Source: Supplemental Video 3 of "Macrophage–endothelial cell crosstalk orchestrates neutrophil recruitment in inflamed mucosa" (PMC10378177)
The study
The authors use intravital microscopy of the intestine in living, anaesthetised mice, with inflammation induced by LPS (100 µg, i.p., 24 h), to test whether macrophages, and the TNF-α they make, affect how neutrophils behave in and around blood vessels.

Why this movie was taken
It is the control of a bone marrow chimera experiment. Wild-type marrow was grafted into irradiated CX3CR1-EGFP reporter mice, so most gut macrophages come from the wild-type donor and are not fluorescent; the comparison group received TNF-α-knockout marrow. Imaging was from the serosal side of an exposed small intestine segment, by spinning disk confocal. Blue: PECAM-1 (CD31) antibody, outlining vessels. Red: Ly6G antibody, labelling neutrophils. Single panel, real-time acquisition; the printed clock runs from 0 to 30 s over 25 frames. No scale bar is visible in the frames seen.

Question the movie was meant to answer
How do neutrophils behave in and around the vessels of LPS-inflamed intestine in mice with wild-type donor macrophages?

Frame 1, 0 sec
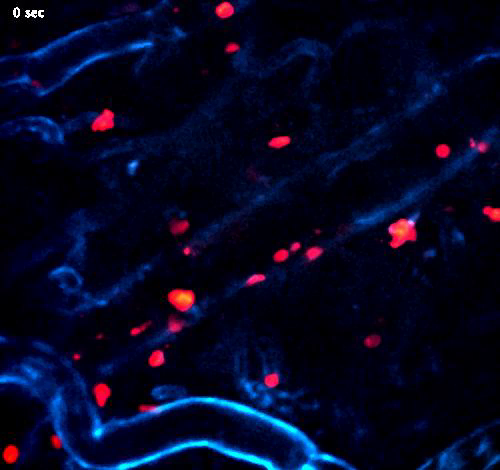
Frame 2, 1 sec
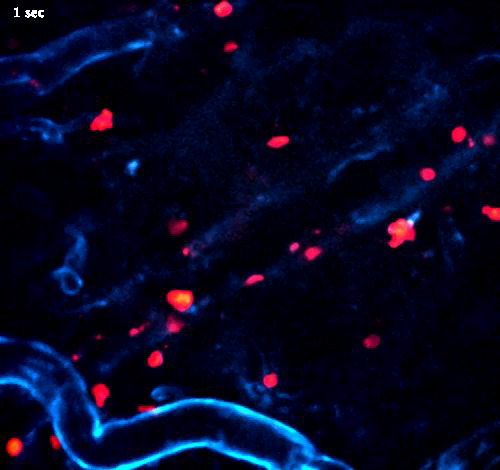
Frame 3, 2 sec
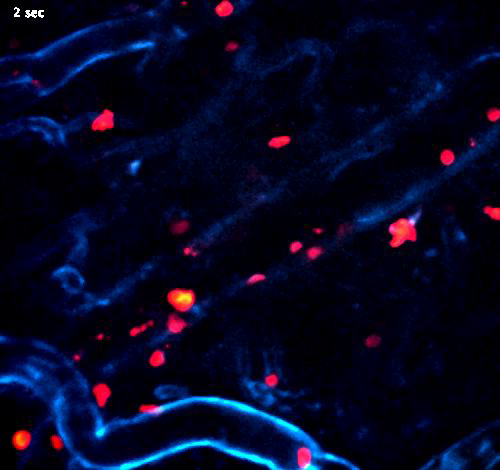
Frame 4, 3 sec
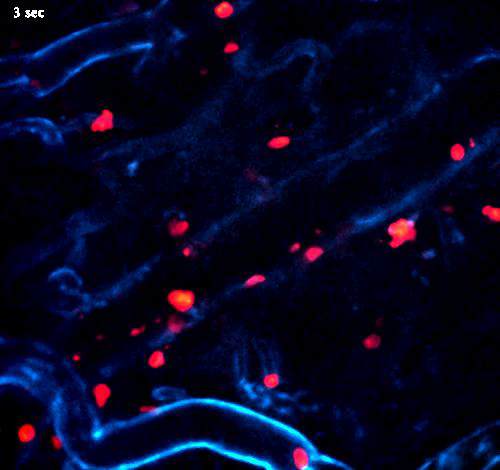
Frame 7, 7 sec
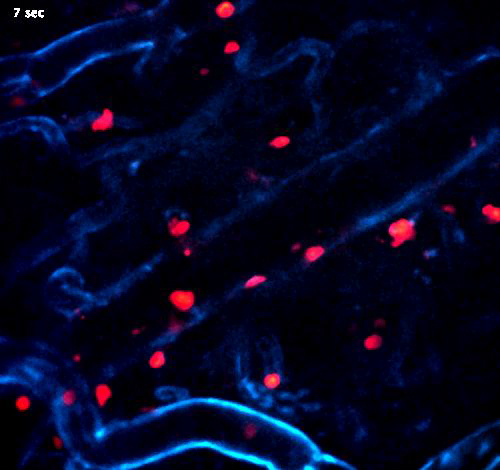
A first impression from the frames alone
A stationary neutrophil sits just outside a PECAM-1 gap, with Ly6G material leading back to the gap: a possible cell caught while crossing. Frames: a lobed neutrophil stays just outside the upper wall for the whole movie. A small Ly6G spot lies beside it, at or next to the interruption in the wall line. In the later frames (about 16 to 25) a faint Ly6G bridge seems to join spot and cell. Punctate PECAM-1 signal caps the side of the cell away from the lumen. Knowledge: neutrophils crossing venules can leave a trailing uropod in the wall, and PECAM-1 can open around them at junctions. Inference: this may be a late or stalled crossing, which the notes' statement that no crossing was seen would not capture because nothing moves in 30 s. One optical plane cannot prove it; the gap could be a side branch or an out-of-plane wall segment, and the spot could be debris.

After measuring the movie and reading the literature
Neutrophil outside a vein, tail in wall
One motionless neutrophil just outside an inflamed gut vein is joined by a faint neck to a small fixed spot at the vein wall, possibly its tail still held there, but the neck seems to 'grow' mainly because the focus drifts and the 'gap' in the wall is mostly weak staining.

Neutrophils leave blood by squeezing through the venule wall, and the rear of the cell is often the last part to let go. The first reader proposed that one motionless neutrophil beside a wide gut venule was caught in that act. What would prove it, a z-stack followed for minutes, does not exist here, so whether this is one cell crossing remains untested.

The parts are there, once, in one movie. The cell body lies about 6 um outside the line fitted to the wall, with all its pixels beyond it. A small Ly6G spot stays fixed for all 25 frames. In late frames a faint neck joins them. It is not just glow: among 14 stationary objects this cell alone has a clearly raised sector beside it, and seven control pairs of neighbouring objects show a weaker link.

Other measurements go against the reading. In the early focal plane almost nothing joins spot and cell. The apparent growth of the neck follows focus: an index from the vessel channel, leaving this site out, accounts for 82-88% of the variance in cell, neck and spot, with no time trend left. Matched-focus frames mostly agree, though frames 1 and 12, and 21 and 25, do not. The PECAM-1 gap is about 18 um wide, and three other dim stretches lie on the same venule. The spot lies 3-5 um to the lumen side of the late wall line, which fits a tail in the lumen but also a fragment on another part of the wall. The PECAM-1 arc beyond the cell could belong to a capillary.

I put a neutrophil outside with its rear still held at the wall at about 50%, a tissue cell beside an unrelated fragment at 25%, and a cell in a branch or overlying capillary at 20%. No moving cell entered the gap in 30 s.

The paper prints this field in Fig 6H and puts an 'Attached' arrow on the neck side of this cell. Neck and spot are not mentioned in the passages read, and Supplemental Figs 1 and 4 do not show the site. No similar case was found in 0 of 3 other movies, which hold few extravascular cells.

Delayed release of the neutrophil's rear from the outer vessel wall is already described. What is left is one possible intestinal example and a modest caution that a half-exited cell can be labelled adherent.

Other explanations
(1) Cell in a side-branch mouth or capillary overlying the venule, about 20%. For: PECAM-1 arc on the far side, wide wall gap, hook nearby. Against: no moving cell entered the gap in 30 s; arc not continuous with the venule wall in the projections. Not excluded.
(2) Tissue neutrophil next to an unrelated Ly6G fragment on the wall, the neck being out-of-focus material, about 25%. For: other Ly6G specks lie on this venule wall; no continuity in early focus and bridge brightness varies at similar focus. Against: control pairs do not show such a saddle in late focus. Not excluded.
(3) Luminal adherent cell on an out-of-plane wall, as the authors' 'Attached' arrow might mean, about 5%. Against: all cell pixels outside the fitted wall line.
(4) Progressive crossing within the 30 s: not supported; change follows focus, with no residual time trend. A slow change cannot be excluded, because the latest frames have no early frame at the same focus.
(5) Gap as a PECAM-1 opening around the cell: not supported; about 18 um wide, three other dim stretches on this venule.

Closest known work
Nearest opened: PMC10431918. Live imaging of extravasating neutrophils after IL-1beta shows delayed uropod detachment and elongation before release from the basement membrane; CD31 signalling promotes release. Same: body outside, rear held at the wall. Differs: intradermal IL-1beta, followed over time, mechanism tested.
PMC13694715 (opened): GPR84 loss prolongs attachment to the outer venular wall in TNF-stimulated cremaster, imaged with anti-PECAM-1; it cites Hyun et al 2012 on uropod elongation as a common final step (not opened).
PMC11196655 (opened): 3D intravital diapedesis in cremaster and omentum with anti-PECAM-1.
PMC3448630, PMC9672103, PMC9802210: not opened, abstracts only.
Left as new: at most one unproven example in LPS-inflamed small intestine, and the point that Fig 6H labels such a cell 'Attached'.

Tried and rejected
Bridge as cell halo: not supported; the opposite side falls to 1-4 and the other 13 objects show lower halos. Bridge as overlap blur of two near objects: seven control pairs give late saddles of 0-20 vs 52, but the target pair itself has almost none in early focus. Bridge growth as real transfer: not supported, with the unmatched pairs 1/12 and 21/25 as exceptions. Gap as pore: rejected. Blue inside the spot as proof of endothelium: not used; its blue/red ratio 0.48 is like wall-lying cells (0.43-0.60), but most red objects carry blue. Cells entering through the gap: none in 30 s.

